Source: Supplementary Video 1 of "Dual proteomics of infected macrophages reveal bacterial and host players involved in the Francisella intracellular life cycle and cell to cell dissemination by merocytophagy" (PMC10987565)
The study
The authors use proteomics of Francisella novicida and its host macrophages, plus live imaging and flow cytometry, to study the bacterium's life inside these cells and how it spreads.

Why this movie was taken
It is one of three example time-lapses following infection in a mouse macrophage-like line (J774A.1). Cells were infected with wild-type F. novicida at 100 bacteria per cell for 1 h, washed, and kept in medium with gentamicin, an antibiotic used against bacteria outside cells. Green is GFP made constitutively by the bacteria from a plasmid; red is mKate2, a protein restricted to the macrophage nuclei; grey is transmitted light. Single panel, 20× objective, Incucyte S3, one image every 2 min. The printed clock (h:min:s) runs from 08:40:00 to 19:58:00; its zero point is not stated. Scale bar 100 µm.

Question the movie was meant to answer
What happens over time to an infected macrophage, its neighbours and the green bacteria?

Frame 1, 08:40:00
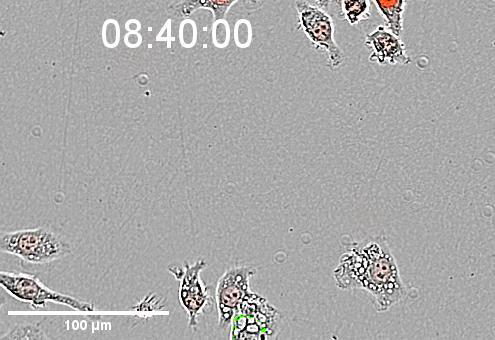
These are J774A.1 macrophages, professional phagocytes that crawl, ruffle and engulf particles into phagosomes that normally acidify and digest their contents. *F. novicida* subverts this: other work shows that it uses a type VI secretion system to escape the phagosome and multiply in the cytosol, where leaked bacterial DNA can trigger the AIM2 inflammasome and lytic death (pyroptosis). Gentamicin enters cells poorly, so it should spare bacteria inside a host but kill those released into the medium. The experiment can therefore ask how long an infected cell survives, and whether its bacteria reach neighbours through contact or through uptake of infected remains.

At this point infection is visibly established in one macrophage, at the lower edge of the field, where bacterial GFP lies in patches and thin rims between large vacuoles. That pattern fits bacteria in the cytoplasm squeezed around vacuoles, though this resolution cannot settle their compartment. The macrophage pressed against it has an intact mKate2-positive nucleus with clear nucleoli and no detectable GFP; a few bacteria could still be below detection. The other macrophages are attached, many spread or elongated, also without evident GFP. One is heavily vacuolated too, so vacuolation alone does not mark infection.

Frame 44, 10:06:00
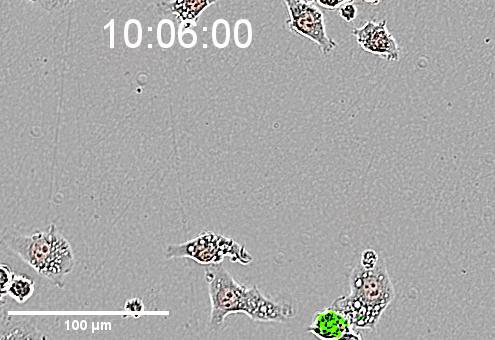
The infected macrophage stays motile for most of this interval, then rounds up, and as it does so a small bacterial signal appears inside a neighbour. It crawls and reshapes while bacterial GFP shifts in patches around its vacuoles; it passes partly out of view, so identity is probable rather than certain. It leaves its first neighbour, touches the vacuolated macrophage around 09:00, then returns. Between 09:52 and 10:06 the patches become a nearly solid mass, too fast for bacterial growth alone. Contraction and loss of the large vacuoles probably pack an existing population into less space. Rounding may precede death, but the retained GFP gives no sign of lysis.

The first neighbour holds on by a thin process, then separates without detectable GFP. The vacuolated macrophage differs. It meets the infected cell at about 09:56, and from 10:00 a GFP spot lies among its vacuoles, first beside the contact and by 10:04 about 9 µm beyond the host's GFP edge. That gap argues against glare. It fits trogocytosis, the nibbling of a live neighbour: in other J774A.1 cultures *F. tularensis* passes between touching cells (PMC4786427). Bacteria on the surface remain possible.

Another GFP-negative macrophage clings to the host from 09:54. At the left edge, a macrophage rounds by 09:32 and splits in two at 10:04–10:06, so apparently uninfected cells are still cycling.

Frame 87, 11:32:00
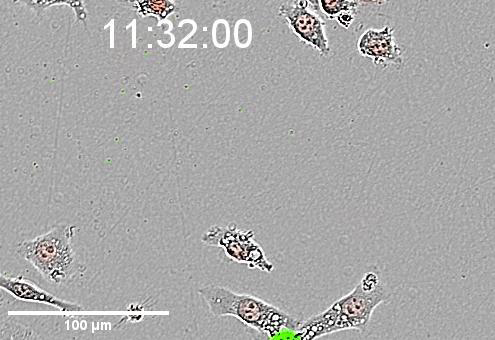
The vacuolated macrophage keeps its small bacterial load for half an hour and then loses it, so the transfer does not visibly take hold. The GFP spot stays among its vacuoles until 10:30, even at 10:12–10:14 when it has let go and the spot lies about 13 µm from the host's GFP. It is gone by 10:32, and no GFP shows when the cell pulls well away at 10:44–10:48. Its bacteria may have been digested or expelled, or lost from focus.

The infected macrophage stays rounded and packed with bacterial GFP for nearly 90 minutes, so rounding has not led promptly to lysis and release. It probably grips the dish weakly. Between 10:34 and 10:50 it shifts about 29 µm once the first neighbour's extended tip reaches it, so that cell probably reels it in. The vacuolated macrophage extends back by 11:16, and both now hold the infected cell. The macrophage that joined from below is also still attached, without visible GFP.

From about 11:18, scattered GFP specks appear in open space far from this cell. They are probably bacteria or bacteria-laden debris released by a host outside the field, since the visible host keeps its GFP. Gentamicin may already have killed them, as GFP can outlast viability.

An elongated macrophage reappears at the left edge, consistent with a daughter cell respreading after division.

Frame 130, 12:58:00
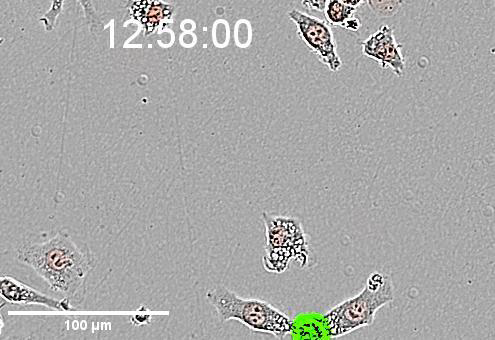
The infected macrophage still keeps its bacteria about three hours after it rounded up, and its bacterial load is probably still growing. The GFP signal widens from about 21 µm before 11:30 to about 25–26 µm after 12:20, while the dark-rimmed body inside it stays near 15 µm. Glare spreading beyond an unchanged body points to a brighter source, as expected if bacteria multiply, although a focus shift could contribute and saturation prevents a growth rate. The signal stays sharply bounded, with no burst. Two flanking macrophages hold on, probably pulling the host as their tips reshape, and show no GFP clear of its glare.

A third, GFP-negative macrophage crawls roughly 30 µm and fills with bright vacuoles. From 12:16 it puts out ruffles, and by 12:58 curved lamellae project toward the infected cell, about 25 µm away. This fits vigorous macropinocytosis (bulk fluid uptake); attraction to the infected cell is only a guess.

At the upper edge, a body filled with diffuse mKate2 balloons out at 12:38, swells and fades by 12:58. This looks like lytic death of a macrophage without visible GFP, its nuclear mKate2 leaking away; most of that cell lies outside the field.

The free GFP specks are gone by 12:16. No visible macrophage gains GFP, so they more likely drifted away, left focus or lost signal than were engulfed.

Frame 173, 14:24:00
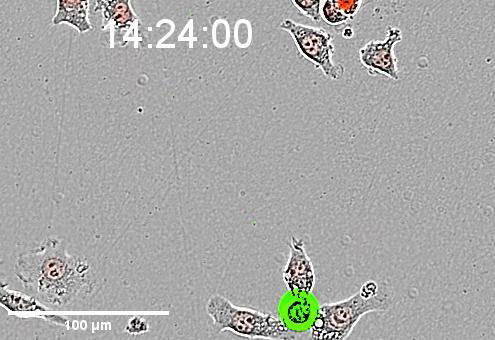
A third macrophage now joins the two flanking the infected cell. Between 12:58 and 13:12 it crosses the roughly 25 µm gap with a broad, vacuole-rich protrusion, touches, withdraws by 13:14, then reaches out again and stays from 13:18. By 13:26 it has narrowed into a polarised cell, with its vacuoles facing the contact and a thin tail behind. Probing followed by a persistent grip strengthens the case for attraction, perhaps by nucleotides or surface lipids exposed on a dying cell, but one approach could still be chance.

The newcomer then probably tows its catch. Between 13:38 and 14:24 its nucleus retreats about 11 µm, and the infected cell follows about 14 µm in the same direction. The host remains round. Its body is still about 15 µm across inside a GFP signal about 27 µm wide, little wider than at the start of this interval, so its glare has nearly stopped spreading. That could mean bacterial growth has slowed, or only that the display is saturated.

None of the three neighbours shows clear internal GFP or an enclosing phagocytic cup: they hold on without engulfing. Glare reaching about 6 µm beyond the host's body could hide a small transfer. The macrophage clinging from below is still there at 13:30 and is no longer seen against the host by 14:24.

Sparse GFP specks return by about 14:00, with no visible source.

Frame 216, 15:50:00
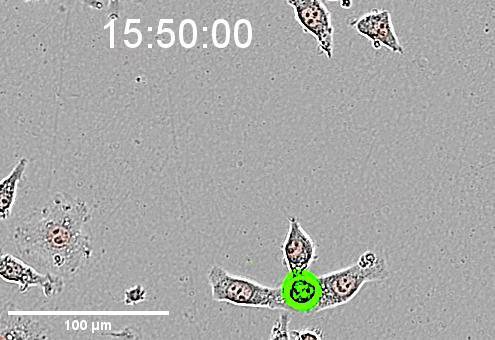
The infected macrophage is still holding its bacteria nearly six hours after rounding, and the three neighbours keep tugging it without taking it up. Between 15:06 and 15:30 it shifts about 11 µm toward the vacuolated macrophage, then partly returns by 15:50. It probably has little grip of its own and moves with its neighbours' contractions. The opposite flanking cell raises curled ruffles by the contact at 15:22 and 15:36, then stretches out with its tip still attached. This looks like membrane probing, but no cup closes and no neighbour shows GFP deeper inside.

The GFP signal keeps the width it had reached by 14:24, and the dark-rimmed body inside is no larger. Further growth is therefore not visible, although saturation could hide it. Bacterial glare overlies the contact edges and could also hide a small transfer.

Sparse free GFP specks appear briefly, without a visible burst of this host.

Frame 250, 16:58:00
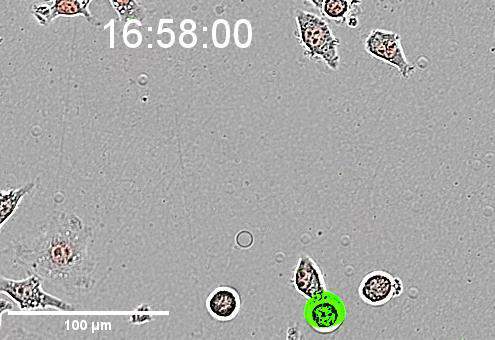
Two of the three macrophages holding the infected cell let go and round up, most likely to divide. The elongated flanking cell withdraws between 16:12 and 16:24. The vacuolated one still touches at 16:36, where its mKate2 looks enlarged and diffuse, and is round and separate by 16:46. By 16:58 both are smooth, refractile spheres with little distinct mKate2, as expected if mitotic nuclear-envelope breakdown disperses a nuclear-localised protein. Neither has visibly divided, so dying is still possible. Neither shows detectable GFP or swelling, so infection-driven lysis is the weaker reading. Hours of contact have left no visible bacterial load in either, including the vacuolated cell that briefly carried GFP that morning. Their near-synchronous rounding may be chance.

The infected macrophage stays round and full of bacterial GFP, without a burst, about seven hours after rounding. The third neighbour remains attached. GFP overlaps its contact tip but not its nucleus, and glare or image offset could produce that, so transfer is unproven.

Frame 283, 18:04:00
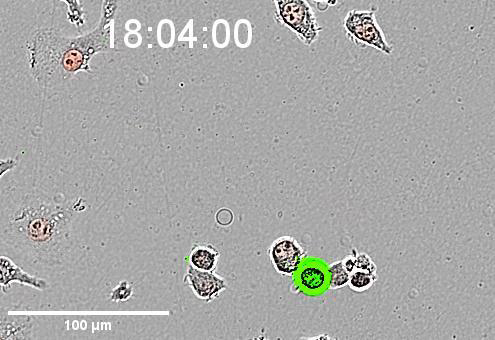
One former neighbour has now clearly divided, supporting the mitotic reading of its rounding. It blebs and lengthens at 17:22 and is two cells by 17:32, as expected when the cortex contracts during cytokinesis. One daughter is respreading by 18:04. Neither has clear internal GFP; a free speck drifting in reaches the other daughter's edge only at 18:04, so adhesion or uptake cannot be judged.

The second rounded macrophage elongates by 17:34, then blebs violently from 17:42. By 18:04 it forms several lobes, with a smoother body touching the infected cell. Division with strong cortical blebbing is likely, and that body may be a respreading daughter, but apoptotic fragmentation remains possible.

The third neighbour shortens and rounds while staying attached, and probably starts to carry a few bacteria. GFP flecks lie at its far end, away from the contact, at 17:00–17:02. From 17:26 to 17:44 and again from 17:58, spots recur in most frames inside its outline on the vacuole-rich side, just beyond the host's glare. Such repetition favours a few attached or ingested bacteria over chance flicker, though they sit close to the contact and no growing load follows. Its mKate2-positive nucleus and nucleoli persist, arguing against mitosis so far. The infected macrophage still holds its bacteria about eight hours after rounding.

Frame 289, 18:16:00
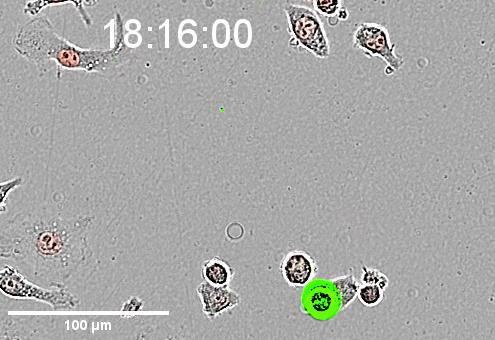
The second rounded macrophage now looks more convincingly like a dividing cell than a dying one. The body touching the infected cell flattens from a smooth lobe into an angular, ruffled shape, while its partner stays round and the blebs beside it shrink; part of that cluster is probably the curled membrane body the mother cell carried since the morning. That fits one daughter respreading and cortical tension easing after cytokinesis, and neither body shows clear internal GFP.

The third neighbour rounds further into a compact, refractile cell. Its nucleoli grow less distinct, so mitotic entry is now possible but unproven. It also carries small GFP spots on its vacuole-rich side from 18:06 to 18:14, while the infected cell shifts roughly 5 µm away, probably because this neighbour's grip is weakening. Spots that stay with the neighbour as the gap opens are hard to explain by glare, so a few bacteria are probably attached to it or inside it. They fade almost completely at 18:16, perhaps by moving out of focus.

The GFP speck beside the earlier daughter was not retained: the same speck drifts about 100 µm away in 12 minutes. *Francisella* is non-motile, so medium flow probably carries it. The infected host remains unlysed.

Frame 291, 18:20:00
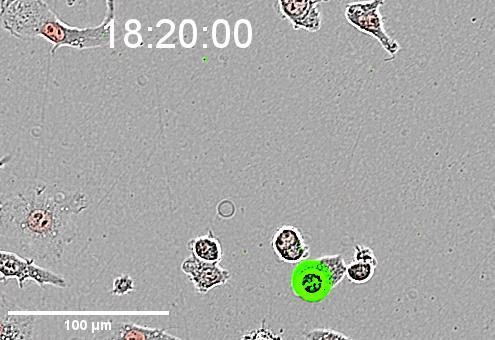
The third neighbour again carries bacterial GFP at its edge, strengthening the case that bacteria are reaching another macrophage. At 18:18, after fading almost completely at 18:16, a small fleck shows among short spikes, probably filopodia or retraction fibres, on the side where spots had recurred. By 18:20 the signal is larger and lies along the inner margin toward the infected cell. The two cell centres have moved a further 2 µm or so apart, so glare alone explains it poorly. The bacteria could be captured from the medium or nibbled from the infected cell with some of its membrane (trogocytosis). Surface attachment is still possible, since no phagocytic cup is seen.

Mitotic entry looks less likely, as mKate2 remains confined to one side with dark nucleoli, beside bright vacuoles.

The infected macrophage stays intact and full of GFP, so any transfer here would not require its lysis.

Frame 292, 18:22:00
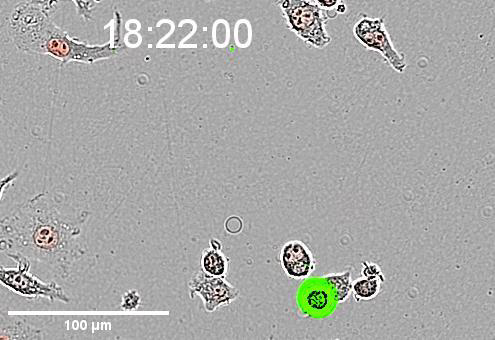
The third neighbour keeps its small bacterial GFP signal for a third frame since it returned, which makes firm attachment or uptake more likely than a passing speck. The signal is slightly fainter in parts than at 18:20, but it stays on the vacuole-rich side facing the infected cell, just inside the outline. Meanwhile the spikes and roughness at that edge largely smooth away, so these bacteria may have been drawn in as the membrane retracted. Bacteria lying on top of the cell would look the same in this projection, and two minutes is too short to judge growth.

Mitotic entry looks still less likely for this cell: mKate2 fills a nucleus with two distinct nucleoli, beside the vacuoles.

The infected macrophage remains round, full of GFP and unlysed. The two cells barely shift relative to each other once the drift of the whole field is discounted, so their rounding and contact are stable for now. One daughter of the earlier division raises a small looped ruffle or bleb, consistent with continued respreading after division.

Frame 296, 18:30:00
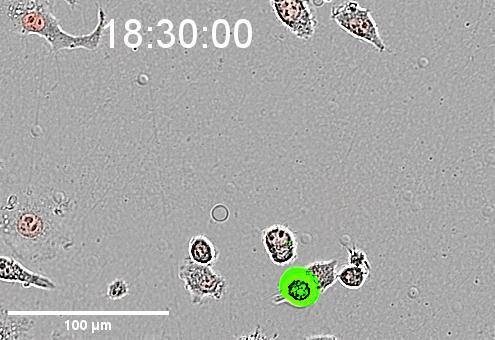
The third neighbour has kept its bacterial GFP in every frame since 18:18, so a passing speck is now unlikely and uptake is the favoured reading. The signal stays with its vacuole-rich half, lying among the vacuoles at 18:24 and 18:26, then collecting near the margin beside the nucleus. It also persists as the gap between the two cells widens by about 2 µm, further weakening glare as an explanation. A curled ruffle rises on that side at 18:24 and is gone by 18:28; it could be gathering bacteria or fluid, but no cup closes around GFP. Bacteria riding on the surface remain possible, and there is no sustained brightening to show growth. The nucleus keeps its mKate2 and nucleoli, so this is still an interphase cell.

The infected macrophage remains unlysed. From 18:26 a thin process, about 5–7 µm long, projects from beneath it on the side away from its neighbours. This may be a filopodium or a taut membrane fibre, and alone does not prove that the host is still alive.

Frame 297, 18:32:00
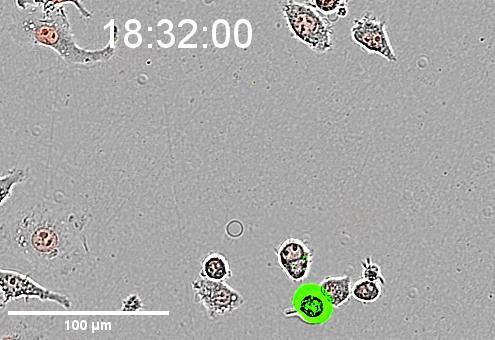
The third neighbour still holds its bacterial GFP, now in an eighth consecutive frame, so stable association continues and uptake remains the favoured reading. The signal looks slightly stronger, at the margin where the nucleus meets the vacuole-rich half, with a fainter trace reaching in among the vacuoles. That would fit bacteria moving inward in a phagosome or macropinosome, but the increase is within earlier flicker and does not show growth. Bacteria on the surface could look the same.

This macrophage changes from an oval to a pear shape, its vacuole-rich end tapering toward the infected cell while its mKate2-positive nucleus, with two clear nucleoli, fills the other end. It may be repolarising toward its former contact, although the cell centres are no closer once field drift is discounted.

The infected macrophage remains unlysed, its thin process still present. The daughter touching it draws in its pointed corner and becomes blockier, probably normal edge remodelling as it respreads.

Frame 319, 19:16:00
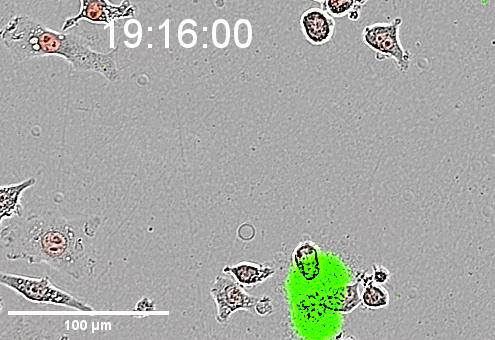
The infected macrophage has finally burst, about nine hours after it rounded, spilling bacteria over its neighbours. At 19:14 it is still round, compact and dark-rimmed. Two minutes later its rim can no longer be made out under a GFP cloud at least 55 µm long and 40 µm wide that holds scattered dark granules, with a fine granular fringe beyond it. Such abrupt spread means membrane rupture and dispersal, not growth. Pyroptosis is plausible, but mechanical failure of an overfilled host would look similar. Gentamicin can now reach the released bacteria, and their GFP does not show whether they survive.

The third neighbour carries its GFP signal right up to 19:14, so its acquisition preceded lysis and probably involved uptake. The spot is brighter around 19:00 than at 18:30 but flickers, so bacteria gathering or multiplying cannot be told apart. The cloud now overlies its vacuole-rich half, and the touching daughter's edge, so fresh uptake cannot be judged. Sparse free specks from about 18:46 also predate this burst, implying another source.

The earlier division's rounded daughter respreads into a spindle by 19:16. At the upper edge, a macrophage without visible GFP rounds up between 18:54 and 19:06 and loses its nucleoli as mKate2 disperses, probably entering mitosis.

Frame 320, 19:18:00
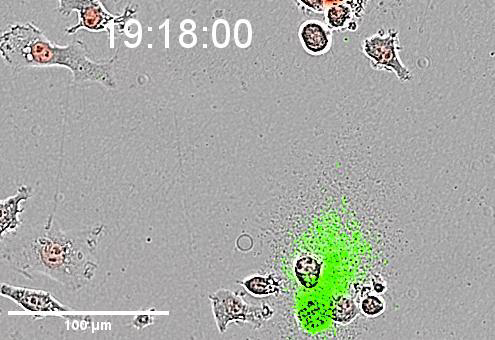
The burst macrophage is now shedding its bacteria into the medium. In two minutes the compact cloud thins into a granular plume, and once field drift is discounted its GFP front advances about 35 µm, with fine dark grains scattered beyond it. These are probably single bacteria and host debris, many too faint to register as GFP. The spread is mostly to one side and farther than non-motile bacteria should diffuse in this time, so fluid flow probably carries them. A dense, dark-flecked GFP core stays at the old host's position, suggesting that its remains still trap part of the load.

The touching daughter draws in and rounds, its body now largely free of GFP, so much of the earlier overlap was overlying bacteria or glare. The third neighbour also shortens, with GFP patches confined to its vacuole-rich half. That fits its earlier acquisition, but bacteria above or below it could contribute. The spindle-shaped daughter shifts about 7 µm toward the plume, its ragged processes facing it. This may be a response to released material, but one step cannot show attraction.

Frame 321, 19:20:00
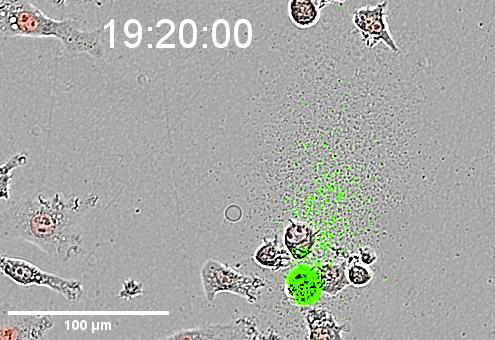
The burst macrophage has released a pulse of bacteria but keeps a bacteria-packed corpse. As the plume clears, a round GFP body about 24 µm wide is exposed at the host's position, with a sharp edge and dark flecks inside. The membrane probably ruptured locally, and overlying bacteria hid the remains. Pyroptotic corpses can keep such a rounded form, but this does not identify the death pathway.

The bacteria already released thin to sparse GFP specks. After drift correction, their GFP front advances roughly 20 µm the same way, while little dense GFP follows from the corpse. This fits a brief discharge carried by flow.

The third neighbour retains GFP among its vacuoles while the surrounding GFP thins, strengthening uptake, although attached bacteria remain possible. The touching daughter shows GFP only along the corpse-facing edge. The spindle daughter advances another 11 µm or so toward the third neighbour and the corpse, making attraction more plausible; it shows no clear internal GFP.

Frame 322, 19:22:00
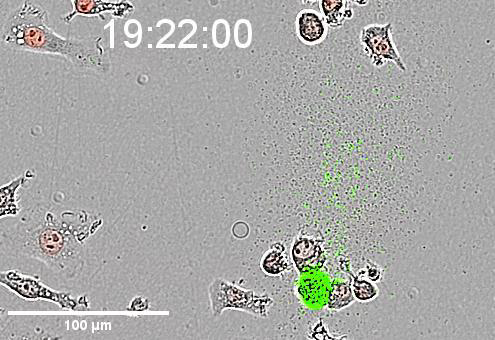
The burst macrophage's corpse is drawn against the third neighbour. Once field drift is discounted, it shifts about 7 µm toward that cell, whose nucleus stays put, while the touching daughter barely moves. The third neighbour may be reeling in a loosely attached corpse, though flow runs the same way and could push it. The contact could lead to engulfment, but no cup is visible. Corpse GFP now overlaps the neighbour's vacuole-rich half, and its exposed vacuoles show little signal, so its earlier bacterial load cannot be followed here.

The corpse still holds a dense bacterial mass, but its edge is more ragged and dark-flecked, suggesting continued breakdown. Its released bacteria keep thinning, with the GFP front carried another 20–30 µm and only a sparse trail behind, which supports a brief discharge.

The spindle daughter, now beside the third neighbour, rounds and shifts along the flow without closing on the corpse, so attraction gains no support.

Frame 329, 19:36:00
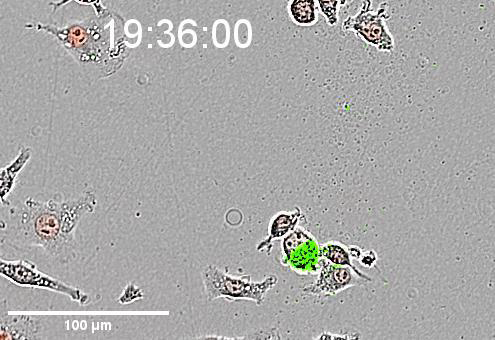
The third neighbour now appears to be engulfing the bacteria-packed corpse, which could deliver a very large dose to a new host. The corpse moves about 12 µm toward that cell's stationary nucleus, so the two close from about 24 to 13 µm apart, and by 19:28 the boundary between them disappears. One outline then seems to hold both, with the nucleus capping the mass and its nucleoli clear, although no cell margin can be traced on the side facing the other macrophages. This persists through 19:36, favouring active uptake over flow pushing the corpse in, but close overlap could look similar and no cup closure is seen. The GFP mass shrinks to about 19 µm, probably through leakage and compaction.

A brief GFP haze beside the corpse at 19:26 suggests a second, smaller leak. The released bacteria thin further, leaving few GFP specks.

Two other macrophages elongate with trailing tails and converge: the spindle daughter, which had rounded without closing, reaches the third neighbour, and another cell reaches the GFP mass from the opposite side by 19:32. This revives the case for attraction. The latter is probably the touching daughter's sister. It has a nucleus with nucleoli of its own, which supports division rather than apoptosis of their mother.

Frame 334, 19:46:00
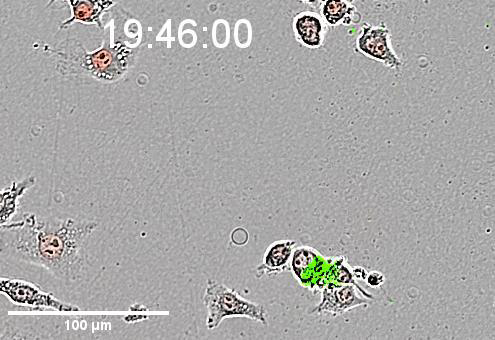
A second macrophage now appears to be taking a share of the bacteria-packed corpse, so one death may seed two new hosts. The probable sister of the touching daughter broadens its contact with the GFP mass by 19:42. At 19:44 the mass loses its round shape, and by 19:46 it has stretched to about 25 µm, with GFP abutting that cell's nucleus. Once field drift is discounted, both nuclei stay put while the centre of the GFP mass moves roughly 6 µm, mainly toward the sister, whose edge becomes ruffled. That fits active pulling or piecemeal uptake of a softening corpse, although bacteria spreading over the cell would look similar.

The third neighbour had not sealed off the whole mass, since part of it could still move into another cell's territory. That cell keeps its nucleoli and GFP beside its nucleus.

The spindle daughter retracts its tails and rounds without clear GFP, so contact again does not ensure transfer. The released bacteria and debris have largely dispersed.

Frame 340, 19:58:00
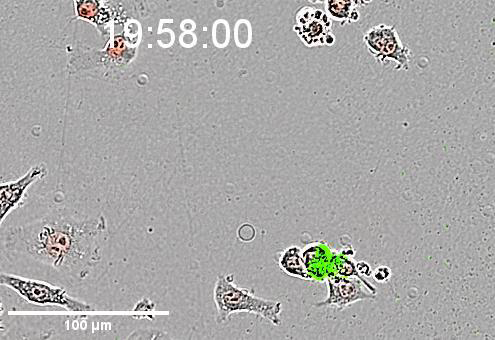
The two new recipients now appear to hold unequal shares of the corpse's bacteria. From 19:48 the GFP mass separates into a dense, rounded lobe against the third neighbour's nucleus and a sparser, patchy part beside the sister's. The dense lobe persists, and by 19:58 it sits within what looks like one smooth outline with that nucleus, favouring engulfment. The earlier shift toward the sister therefore probably involved the smaller share. Overlying bacteria remain possible, and the movie ends too soon to show whether either load replicates.

The spindle daughter extends two pointed processes, presses against the third neighbour, then rounds up, still without clear GFP.

Near the upper edge, the macrophage that had rounded by 19:06 roughens around 19:52 and is ringed by dark blebs by 19:58, still without GFP. Its dispersed mKate2 and about 50 minutes as a sphere resemble the two neighbours that blebbed as they divided, so mitotic blebbing is possible. It has not split, and the blebs ring a shrinking core, so death, perhaps during mitosis, is equally possible. The movie ends before this resolves.

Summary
Macrophages digest engulfed microbes, but *F. novicida* is known from other work to escape into the cytosol and multiply there. One visibly infected J774A.1 macrophage carries this movie. At 08:40 its bacterial GFP sits in patches around large vacuoles. By 10:06 it has rounded and is packed with GFP, mostly an existing load concentrated by contraction. Its GFP then spreads from about 20 µm wide to 26–27 µm by 14:10, around a body that stays near 15 µm, so bacteria probably keep multiplying inside. It stays round and unlysed for about nine hours while several macrophages hold and tug it. The vacuolated neighbour carries a GFP spot among its vacuoles at 10:00–10:30, then loses it. Two neighbours round up and divide, the second with violent blebbing, without clear internal GFP. The third neighbour shows recurring GFP spots from about 17:26 and a steadier signal from 18:18. Between 19:14 and 19:16 the host ruptures. A pulse of bacteria disperses, probably carried by flow, but a bacteria-packed corpse remains. From 19:28 the third neighbour appears to engulf much of it, and from 19:42 a daughter of the second division appears to take a smaller share.

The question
Partly answered. The infected macrophage crawls, rounds, fills with bacteria, persists for hours and then bursts (10:06, 14:10, 19:14–19:20). Contact usually gives neighbours no lasting GFP, and apparently uninfected cells keep moving and dividing. Small transfers before lysis are likely in two neighbours, one transient (10:00–10:30) and one lasting until rupture (from 17:26). After rupture most of the released cloud washes away, while corpse-bound bacteria end up in or against two neighbours (19:28–19:58). The movie does not prove internalisation, since attached or overlying bacteria look the same. It does not show whether transferred bacteria survive gentamicin or replicate. The authors present it as an example of pyroptosis, but nothing in it reports the death pathway, and it follows only one host.

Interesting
1. Neighbours grip the intact host for hours, yet apparent engulfment starts within about 12 minutes of rupture. Rupture may expose "eat-me" signals or make the corpse soft enough to take up. Timing is clear, cause speculative. In the study's second movie, neighbours around a collapsing infected cell also end up with separate GFP patches. Test with annexin V and a membrane-impermeant dye, then block phosphatidylserine recognition or actin.

2. Two neighbours gain small GFP signals long before rupture, about nine hours and nearly two hours earlier. This fits trogocytosis, by which *F. tularensis* passes between live J774A.1 cells (PMC4786427), although capture of free bacteria is possible. The first signal vanishes and the second lasts, so transfer need not mean infection. Moderate confidence in acquisition, low in mechanism. Test with membrane-labelled donor cells, confocal imaging and inside/outside antibody staining.

3. Rupture releases only part of the load, and the corpse keeps the rest. Corpses may deliver concentrated doses and perhaps shield bacteria from gentamicin. Retention is well supported, shielding is a guess. Test with bacterial viability reporters and corpse transfer followed by colony counts. Aim2-deficient hosts would test the death pathway better than loss of gasdermin D alone, because *F. novicida*-infected marrow macrophages lysed without gasdermin D (PMC10230036). NINJ1 loss would test membrane rupture.

